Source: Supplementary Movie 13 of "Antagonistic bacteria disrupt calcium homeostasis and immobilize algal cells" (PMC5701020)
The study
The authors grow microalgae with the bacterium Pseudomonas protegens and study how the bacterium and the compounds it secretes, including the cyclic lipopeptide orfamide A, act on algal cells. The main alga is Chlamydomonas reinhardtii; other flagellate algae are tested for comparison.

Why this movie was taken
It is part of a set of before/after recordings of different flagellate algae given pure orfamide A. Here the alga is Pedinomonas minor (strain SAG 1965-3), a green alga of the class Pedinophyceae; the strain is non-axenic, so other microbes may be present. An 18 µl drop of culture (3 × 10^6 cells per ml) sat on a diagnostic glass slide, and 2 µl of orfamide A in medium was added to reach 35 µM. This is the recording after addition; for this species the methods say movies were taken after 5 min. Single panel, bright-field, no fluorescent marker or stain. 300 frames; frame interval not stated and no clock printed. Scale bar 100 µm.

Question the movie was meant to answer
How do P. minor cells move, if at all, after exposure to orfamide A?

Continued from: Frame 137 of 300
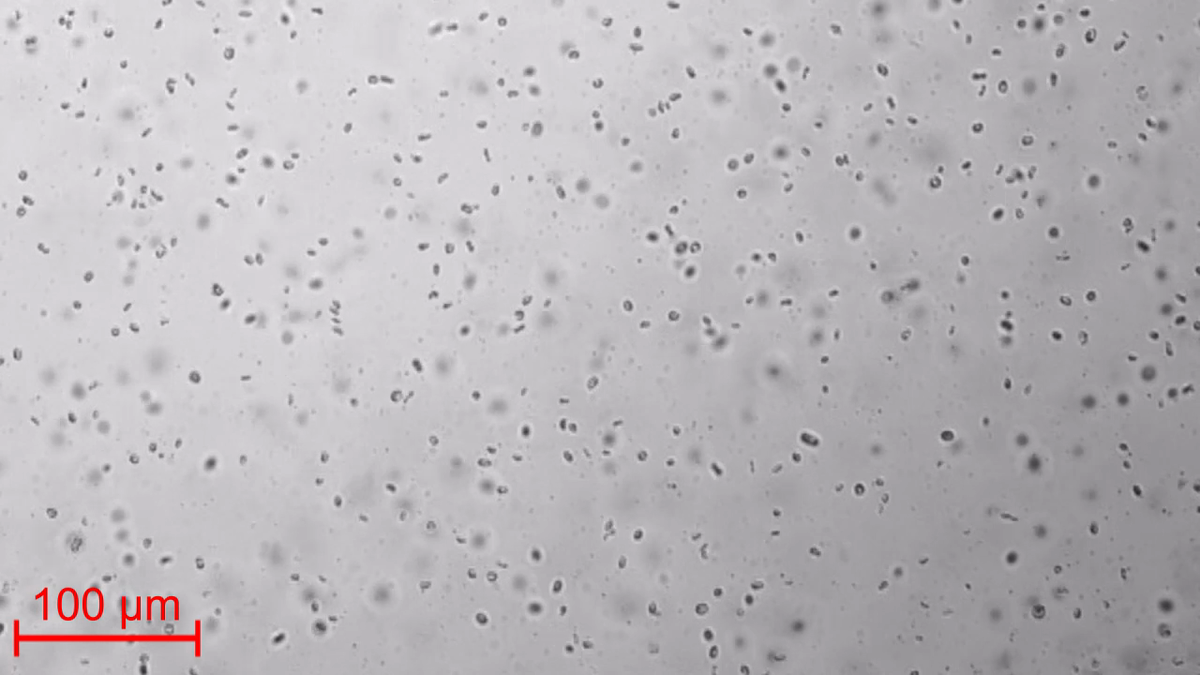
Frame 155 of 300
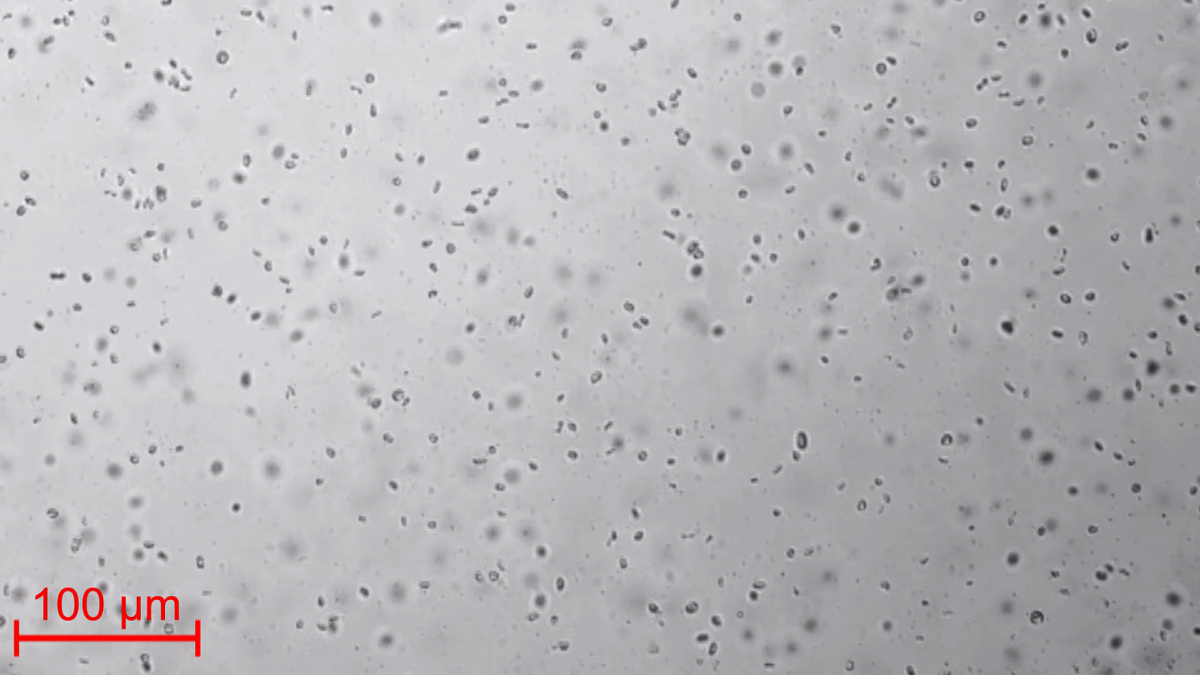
Pedinomonas cells still propel themselves and separate from close contact, so orfamide A has not glued those cells together. On the left side, a row of three closely spaced cells opens within about three frames, and its members are scattered by frame 146. That grouping was therefore brief, probably swimmers crossing or pausing together.

Nearby, a dark alga covers roughly 30 µm and skirts an anchored, ring-like cell. It goes against the shared drift, now about 5–12 µm, so its flagellum must be driving it. It averages only 2 µm per frame, with its quickest stretch around frames 146–149, so the beat or its contact with the glass probably varies.

Right of centre, an unusually large, elongated cell rotates through roughly a right angle almost in place. A beating flagellum on a tethered body could do this, though the cell may be dividing or another microbe. Other anchored cells persist, with no widespread lysis.

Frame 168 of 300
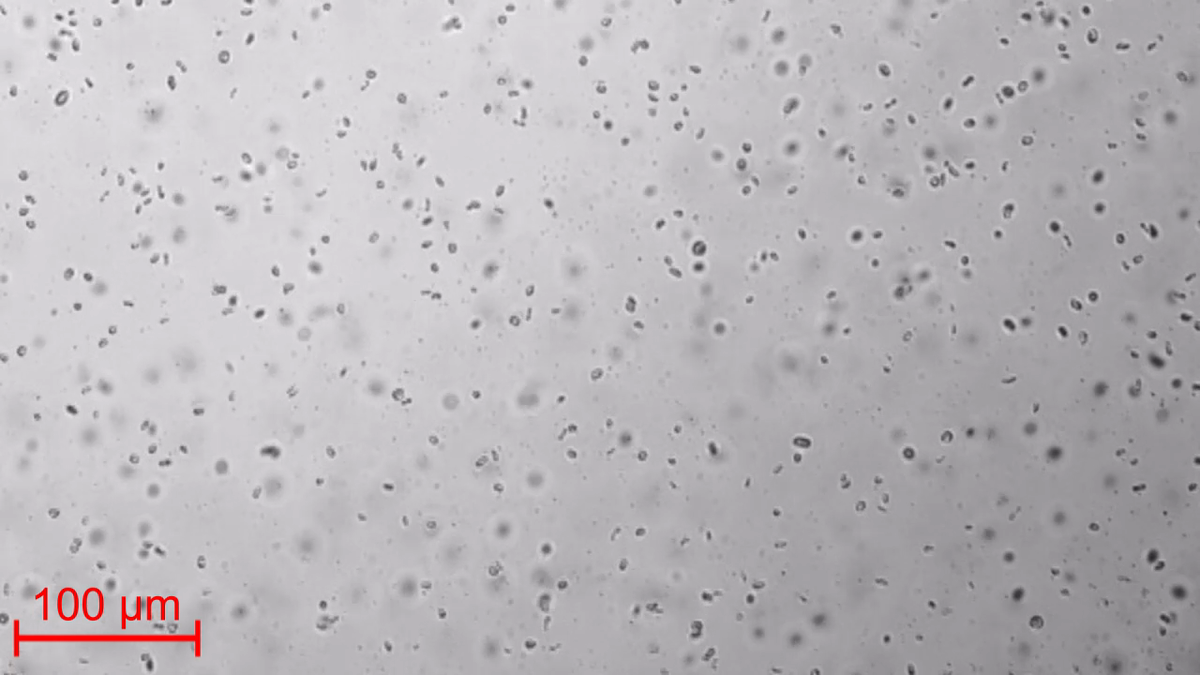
Pedinomonas cells still swim independently. On the left side, two dark algae in the same patch approach each other from opposite directions. The larger covers about 37 µm by frame 164, roughly 4 µm per frame, while the smaller comes the other way at about 2.5 µm per frame. Defocused cells beside them shift only a few micrometres, so each swimmer must be driven by its own flagellum. The larger alga's outline keeps changing, probably because the beat of a side-inserted flagellum turns the body as it advances. By frame 168 a two-lobed dark shape lies where they met; contact and overlap at different depths look alike here.

Right of centre, the unusually large cell turns through about another right angle without leaving its place. Repeated rotation strengthens the idea of a tethered body with an active flagellum, though its identity remains uncertain. Other anchored cells persist, with no widespread lysis or collective stopping.

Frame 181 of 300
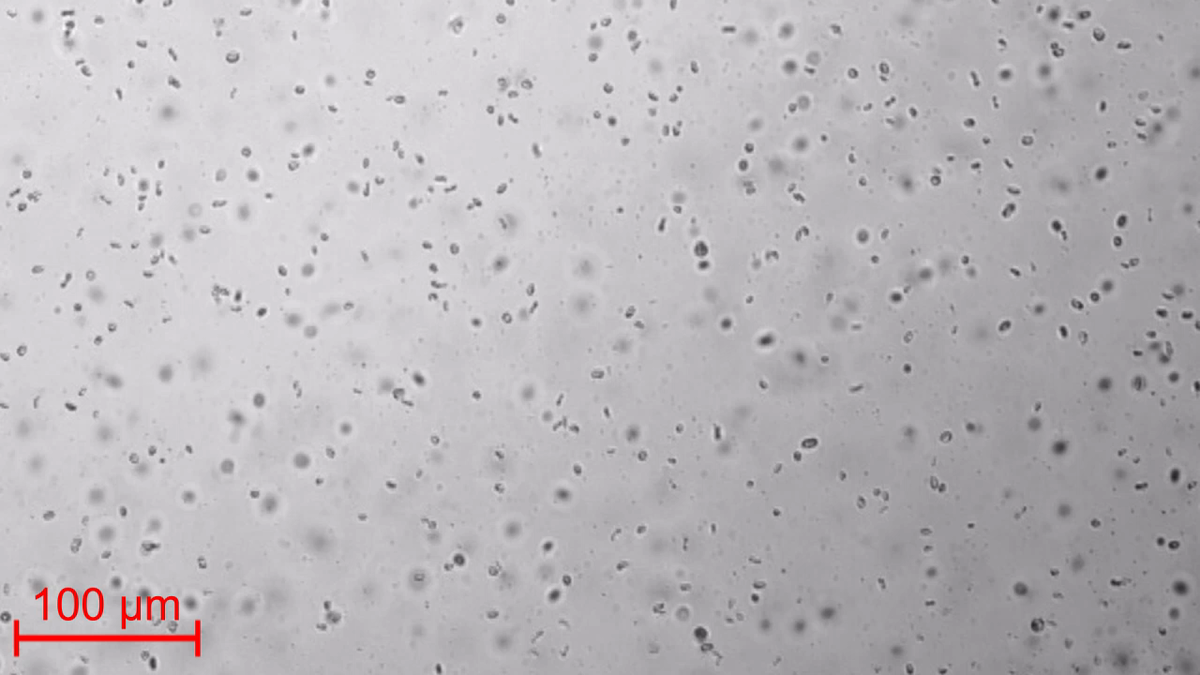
Pedinomonas still generates strong flagellar thrust, and this interval holds the fastest run so far. On the left side, a large oval cell with a pale interior swims about 38 µm in four frames (roughly 9–10 µm per frame) and leaves the field. It stays sharp while turning its long axis, so rapid swimmers are not confined to the defocused layers. Its size leaves some doubt that it is P. minor.

A second, ordinary-sized cell, on the smoothest match, covers nearly 90 µm between frames 175 and 181, near 15 µm per frame, and is still moving at the end of the interval. It passes over the two-lobed shape and between anchored cells that keep their arrangement, while defocused neighbours drift only a few micrometres, so flow cannot explain the run.

The two-lobed shape also shifts, looks like a single oval by frame 172, then blurs. It was probably overlap or brief contact, although one turning, lobed cell is possible. Widespread lysis and collective stopping remain absent; whether swimming is normal still needs the pre-addition recording.

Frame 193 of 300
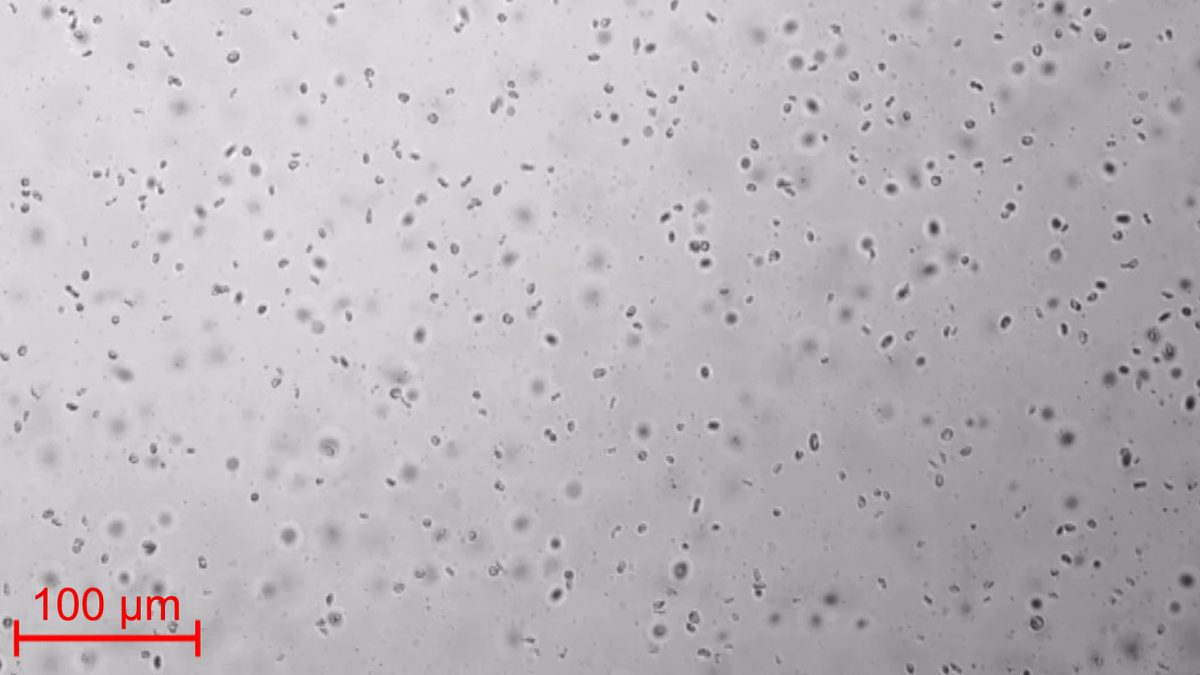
Pedinomonas still shows strong, sustained flagellar propulsion, and the fastest run lasts long enough to follow. On the left side, one alga covers about 130 µm between frames 181 and 189, roughly 16 µm per frame. It rises diagonally, darkens as it nears focus, then bends toward the edge and leaves the field without slowing. It starts exactly where the fast cell of the previous interval ended, so it is most likely the same alga, which has now swum well over 200 µm at this pace. A defocused neighbour that it passes drifts only about 7 µm the other way by frame 193, so this is not flow. The axoneme probably has ample ATP and can change course without a pause.

Right of centre, the large elongated cell turns through about another right angle in place, still touching its small neighbour, again fitting an active cell on a tether. Further up, a large dark body becomes two side by side by about frame 189; a turning pair or a new arrival fits as well as division. Many anchored cells remain, without widespread lysis.

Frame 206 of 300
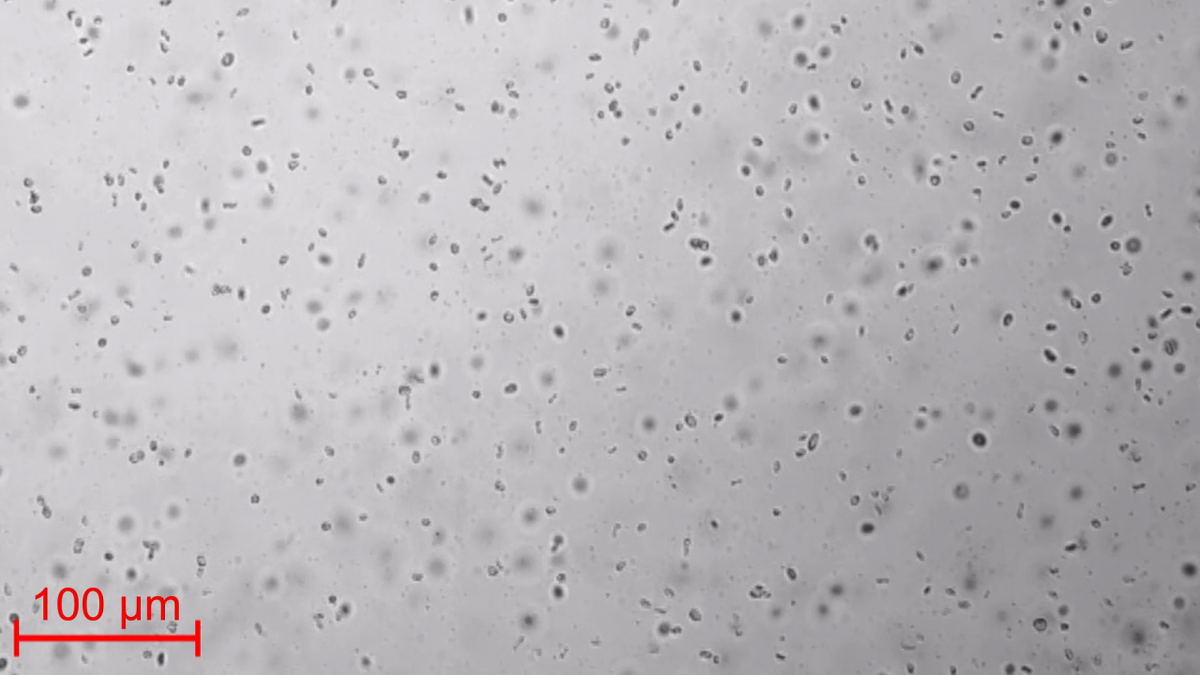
Pedinomonas cells on the right side swim as vigorously as those elsewhere. One dark alga holds a nearly straight course for about 110 µm, at a steady 8–9 µm per frame. Above it, an oval cell goes roughly the opposite way: it barely moves until frame 195, turns its long axis, covers about 85 µm by frame 204 on the smoothest match, then stops beside another cell. Defocused neighbours shift only about 5 µm, so no single current could carry both swimmers. The abrupt stop probably reflects a paused beat or contact with the neighbour or glass, since gradual exhaustion should slow a cell over longer.

Between these paths, a cell darkens into a ring, shifts about 17 µm by frame 197 and then stays put. It probably changed depth or turned end-on; swelling is not established. Many still cells persist, without widespread lysis.

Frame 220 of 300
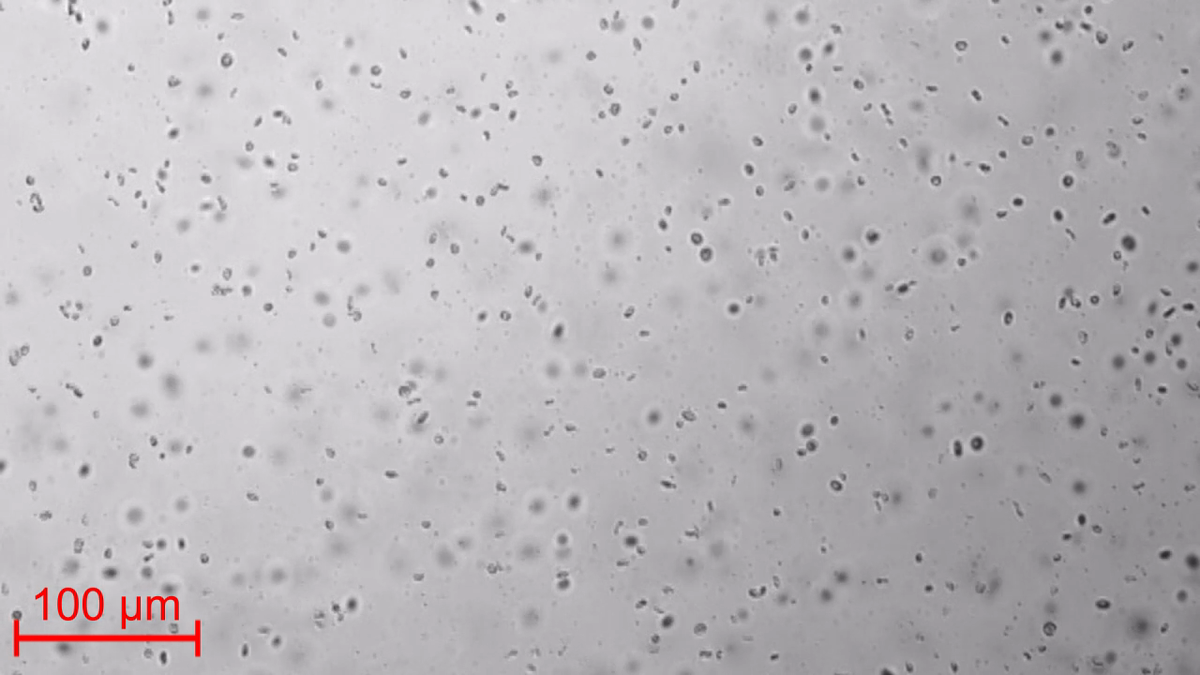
Pedinomonas cells can leave a close neighbour and swim off at a steady pace. On the left side, two blurred algae lie side by side at frame 206. On the smoothest match, one departs at once and covers about 70 µm by frame 215 in a nearly straight line, roughly 8 µm per frame, sharpening as it goes. Its partner drifts only about 5 µm in another direction. Two cells at a similar depth thus behave differently, so neither a current nor a uniform block of flagella by orfamide A explains the pair; the partner may be resting or individually disabled.

Lower on that side, a dark alga comes over a drifting, defocused cell, overlaps it around frames 213–215, then continues beyond it at about 3 µm per frame. The drifting cell barely shifts, so they probably crossed at different depths without sticking.

On the right side, a dark cell appears beside the stationary ring-like one by frame 218. Its sudden appearance fits arrival better than division. Many anchored cells remain, without widespread lysis.

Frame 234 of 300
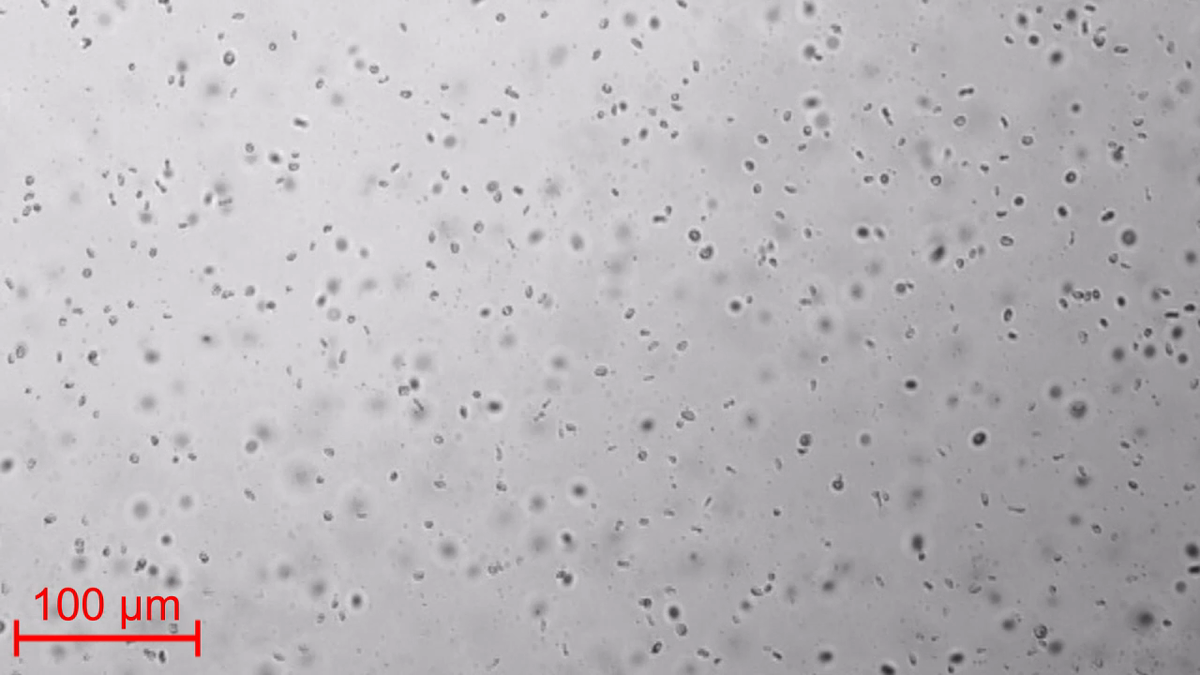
Pedinomonas cells late in the recording still reach the fastest pace seen so far, so flagellar drive shows no progressive loss. On the left side, one dark alga, on the smoothest match, covers about 110 µm between frames 220 and 227, roughly 16 µm per frame. It curves past an anchored cluster toward the edge while that cluster keeps its arrangement. That repeats the pace measured around frames 181–189, suggesting that ATP supply and axonemal beating are holding up in these cells. Lower on that side, a defocused alga keeps a steady course of about 57 µm at 4 µm per frame, while nearby cells in similar blur drift only 4–7 µm in another direction. Different speeds may reflect different beat rates, orientations or species.

On the right side, the dark cell that had joined the stationary ring-like one is no longer beside it by frame 225. It probably swam away, making their pairing temporary contact rather than division or lasting adhesion. Many anchored cells remain compact, without widespread lysis.

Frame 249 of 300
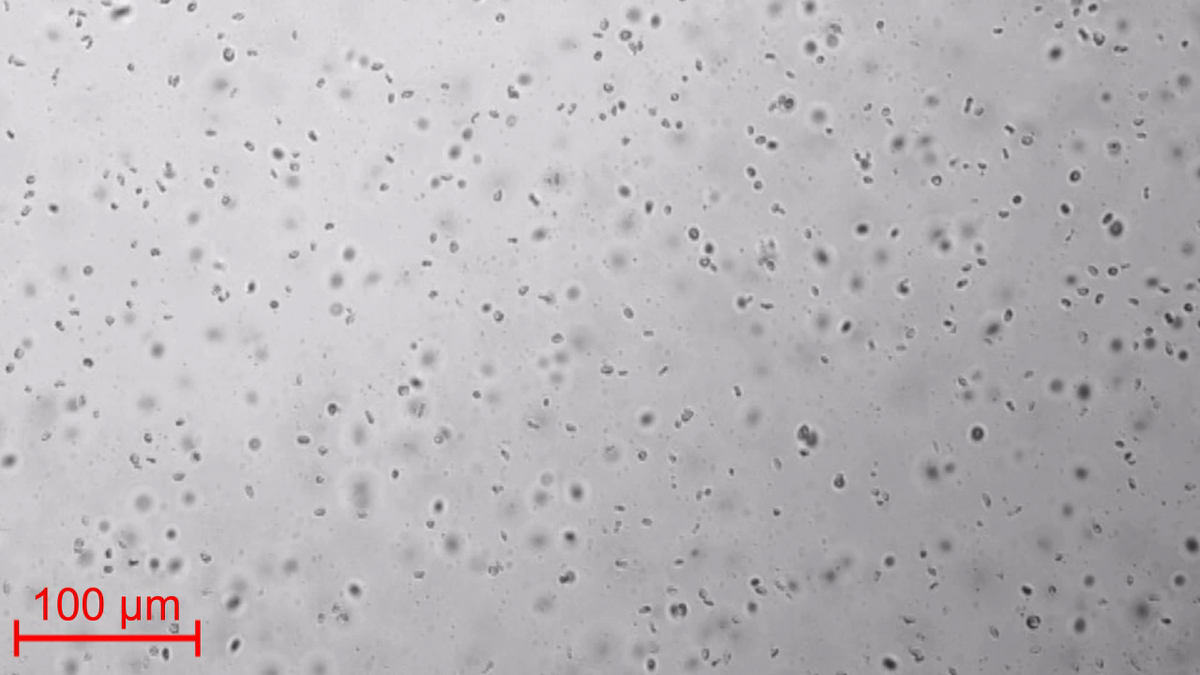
Pedinomonas cells still hold a firm flagellar drive near the end of the recording, with no loss of pace beyond the range noted before. On the left side, a small dark alga covers about 80 µm between frames 237 and 247 on the smoothest match, roughly 8 µm per frame, along a nearly straight diagonal. Defocused cells below it drift only about 4 µm, largely the opposite way, so its own beating flagellum must carry it. It reaches a patch of resting cells, where it can no longer be told apart from its neighbours.

Right of centre, the large cell that turned in place in earlier intervals is still beside its small partner, and its outline now changes between a ring and an oval, as an elongated body would if it tilts. It becomes two-lobed at frame 249, when a second large cell swims down onto it in a few frames. The approach is visible from about frame 246, so this is an arrival and not division.

Many anchored cells remain compact, without widespread lysis. Whether they were already resting before orfamide A stays open.

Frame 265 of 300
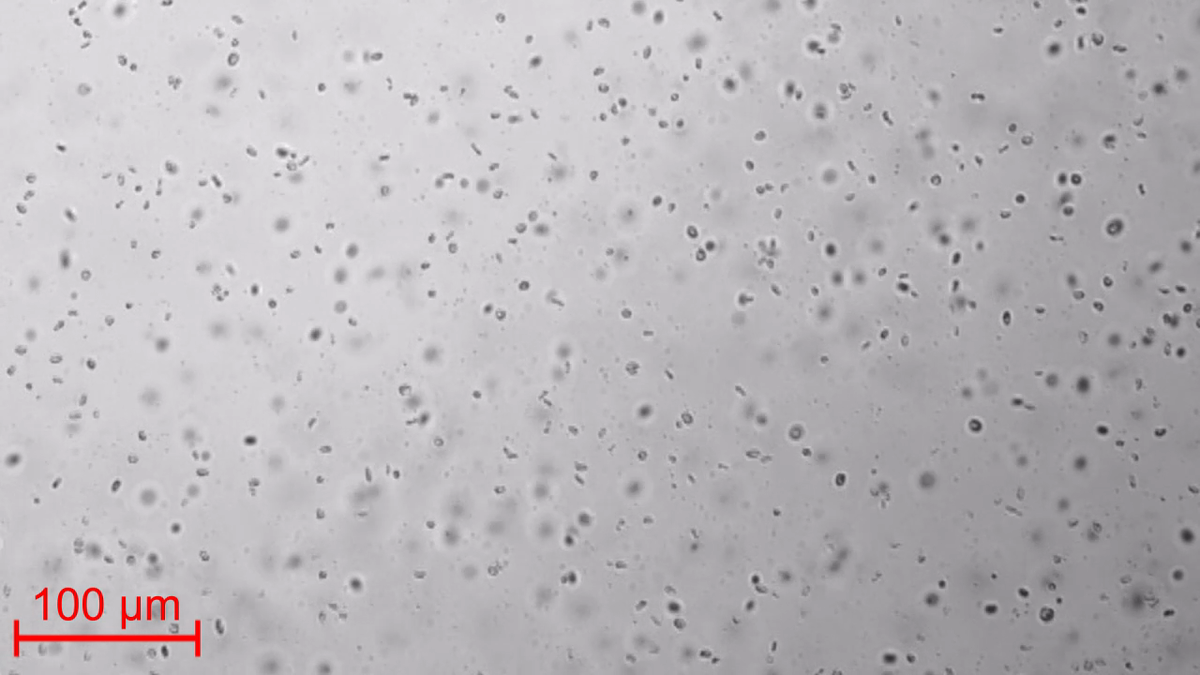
Pedinomonas cells continue to steer and to separate, with no late loss of flagellar drive. On the left side, one dark alga first swims up and inward, slows almost to a halt around frames 252–254, then speeds up and bends the other way. It covers about 50 µm by frame 265, reaching roughly 5–6 µm per frame, while a defocused neighbour drifts only about 3 µm. A change of both pace and heading points to a beat that is still adjustable, though passing contact with the glass could also redirect it.

Right of centre, the two-lobed shape separates at frame 250. The large cell that had swum onto the held cell continues past it without a stop and runs about 100 µm away by frame 257, while the held cell stays beside its small partner. The pairing was therefore a passage, at the same depth or above, with no adhesion. The swimmer's size leaves its identity uncertain.

Many anchored cells remain compact, without widespread lysis.

